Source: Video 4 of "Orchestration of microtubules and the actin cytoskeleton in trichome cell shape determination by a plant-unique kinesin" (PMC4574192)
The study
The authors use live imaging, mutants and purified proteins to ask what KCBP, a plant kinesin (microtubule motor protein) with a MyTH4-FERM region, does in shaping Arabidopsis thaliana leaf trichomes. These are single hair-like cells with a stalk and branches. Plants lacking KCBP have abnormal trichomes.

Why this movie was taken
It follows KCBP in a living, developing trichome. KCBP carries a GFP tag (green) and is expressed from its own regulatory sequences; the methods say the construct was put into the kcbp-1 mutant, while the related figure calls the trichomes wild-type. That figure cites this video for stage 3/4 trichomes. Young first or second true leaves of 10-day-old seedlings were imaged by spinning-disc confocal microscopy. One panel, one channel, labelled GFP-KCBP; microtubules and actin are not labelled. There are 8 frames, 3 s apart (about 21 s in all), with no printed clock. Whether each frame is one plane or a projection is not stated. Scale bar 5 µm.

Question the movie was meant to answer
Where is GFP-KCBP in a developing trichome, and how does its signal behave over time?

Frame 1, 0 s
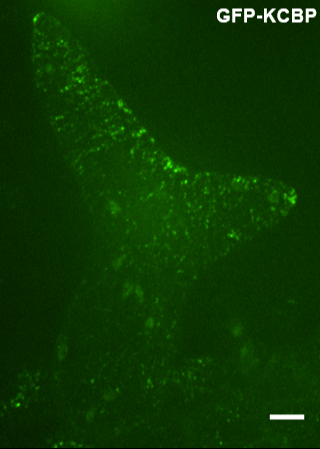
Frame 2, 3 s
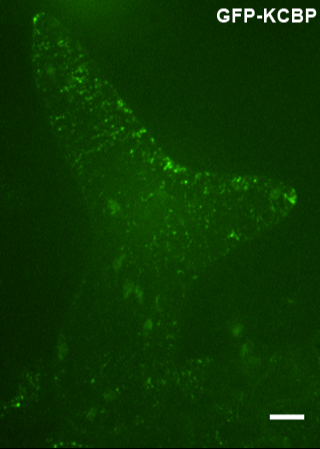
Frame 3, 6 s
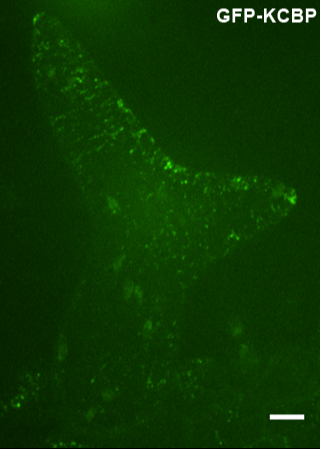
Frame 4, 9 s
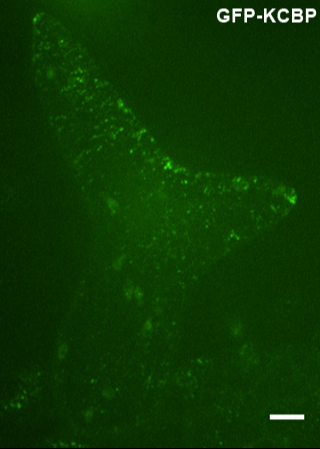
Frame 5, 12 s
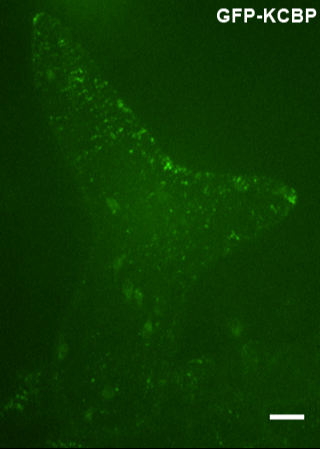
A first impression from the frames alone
KCBP forms a lasting cap at the branch apex, where microtubules may be absent. Frames: clusters mark both apices from 0 to 21 s, and the shorter tip's cap remains among the brightest structures. Established: the notes cite GFP-tubulin trichomes with a microtubule-depleted apex (PMC5074588). Inference: a microtubule motor concentrated there may be held by actin or membrane, for example through its MyTH4-FERM region, with a different anchor from the KCBP in the transverse rows. Microtubules are not labelled in this cell, so the mismatch is indirect.

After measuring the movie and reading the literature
Plant motor protein stays at hair-branch tips
In one growing leaf hair, the tagged motor protein KCBP sits in small bright patches at both visible branch tips for all 21 seconds, which the source paper already reports, from this same cell, as lying where microtubules are scarce and a fine actin cap is present.

What holds KCBP at the tip cannot be tested in this movie: microtubules and actin are unlabelled, and I found no drug test or tip localisation of deleted proteins in the source paper. What can be tested is whether the patch is there and lasts.

A trichome branch lengthens by spreading its wall while sharpening its tip. GFP-KCBP, a plant microtubule motor whose tail can also bind actin, forms a bright patch at 2 of 2 visible tips of this one cell, in 8 of 8 frames. Only the branch crotch matches the short tip in brightness. 'Cap' is generous: the short-tip core is about 1.3-1.5 um across by the printed bar. Drift, saturation and a nearby plastid-like body do not explain it.

The patches are also steady. Compared with nine non-apical clusters of like brightness, the two tips keep more signal (0.69 and 0.68 against median 0.55) and a more constant pattern (0.93 and 0.97 against median 0.65). One of the nine comes close at 0.91, and two dimmer spots elsewhere reach about 0.90-0.93. My first report called the tip fade ordinary; the matched test corrects that. With one cell and 21 s it stays a hint.

The enrichment repeats in 1 of 1 other trichome KCBP movie (Video 3). Other cells show microtubule holes at tips and a fine actin cap. Against a strict reading, single planes show tubulin along much of a young tip and some GCP2 puncta on the tip outline, so 'depleted' is safer than 'absent'.

The observation and its explanation are the authors' own. Figure 2G is this very cell, arrows on both tips. The Results place the highest KCBP in the microtubule-depleted apex, citing this video, and the Discussion proposes FERM binding to cortical actin, backed by binding in vitro. Two results limit that model: KCBP without FERM rescues branch number, and the actin cap is lost without KCBP, so KCBP may organise actin as much as be held by it.

The nearest known paper is the source, PMC4574192; PMC12098400 restates it, and PMC5074588 shows a tip free of microtubules and TCS1. All that is left as new is the small persistence measurement. The finding is real and already in print.

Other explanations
1. Residual or sparse microtubules hold the KCBP (about 25%). For: the incipient branch has a sparse meshwork, not none (a check legend); GFP-TUB6 planes show cortical signal round much of the young tip, and GCP2 planes show some puncta along the tip outline; KCBP has two microtubule-binding regions. Against: end-on holes in Videos 3 and 6 and in Figure 3D.
2. Membrane, ARP2/3-W/SRC or another tip protein recruits KCBP (about 20%). For: the Discussion cites ARP2/3 and BRK1 at the branch apex. Against: no direct recruitment test found.
3. Projection or edge brightening at a narrow tip as sole cause (about 4%). Against: single planes show KCBP at the young tip; the crotch, also on the outline, changes its core pattern (0.34).
4. Plastid light or saturation (about 1%). Against: the body and the patch are separate in frame 1; 0-3 saturated pixels lie outside the scale bar.

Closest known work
PMC4574192 (source, opened) is nearest: same cell, same tip patches, same microtubule-poor zone, same actin/FERM explanation. Left as new: only the measurement that the two tip patches are more fixed over 21 s than like-bright clusters.
PMC5074588 (opened): microtubules and TCS1-GFP both absent from the extreme apex; no KCBP tip imaging in the passages read.
PMC12098400 (review, opened): restates the KCBP result and the tip actin meshwork in the microtubule-depleted zone.
PMC3689661 (abstract only): KCBP dimerisation; not about tips.

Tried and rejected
Drift, saturation and plastid overlap as the source of the patch: rejected. My first claim that tips fade as the cell does: withdrawn, because the whole-cell median of 0.68 includes dim discs; matched clusters keep 0.55. Brightness as the reason for fixity: no clear relation among 31 non-apical clusters (rho 0.19, p = 0.30). Fixity being unique to the tips: not supported, as one matched cluster scores 0.91 and two dimmer spots about 0.90-0.93. Searches for KCBP tip anchoring beyond the source gave nothing closer. Video 1 does not bear on tips.

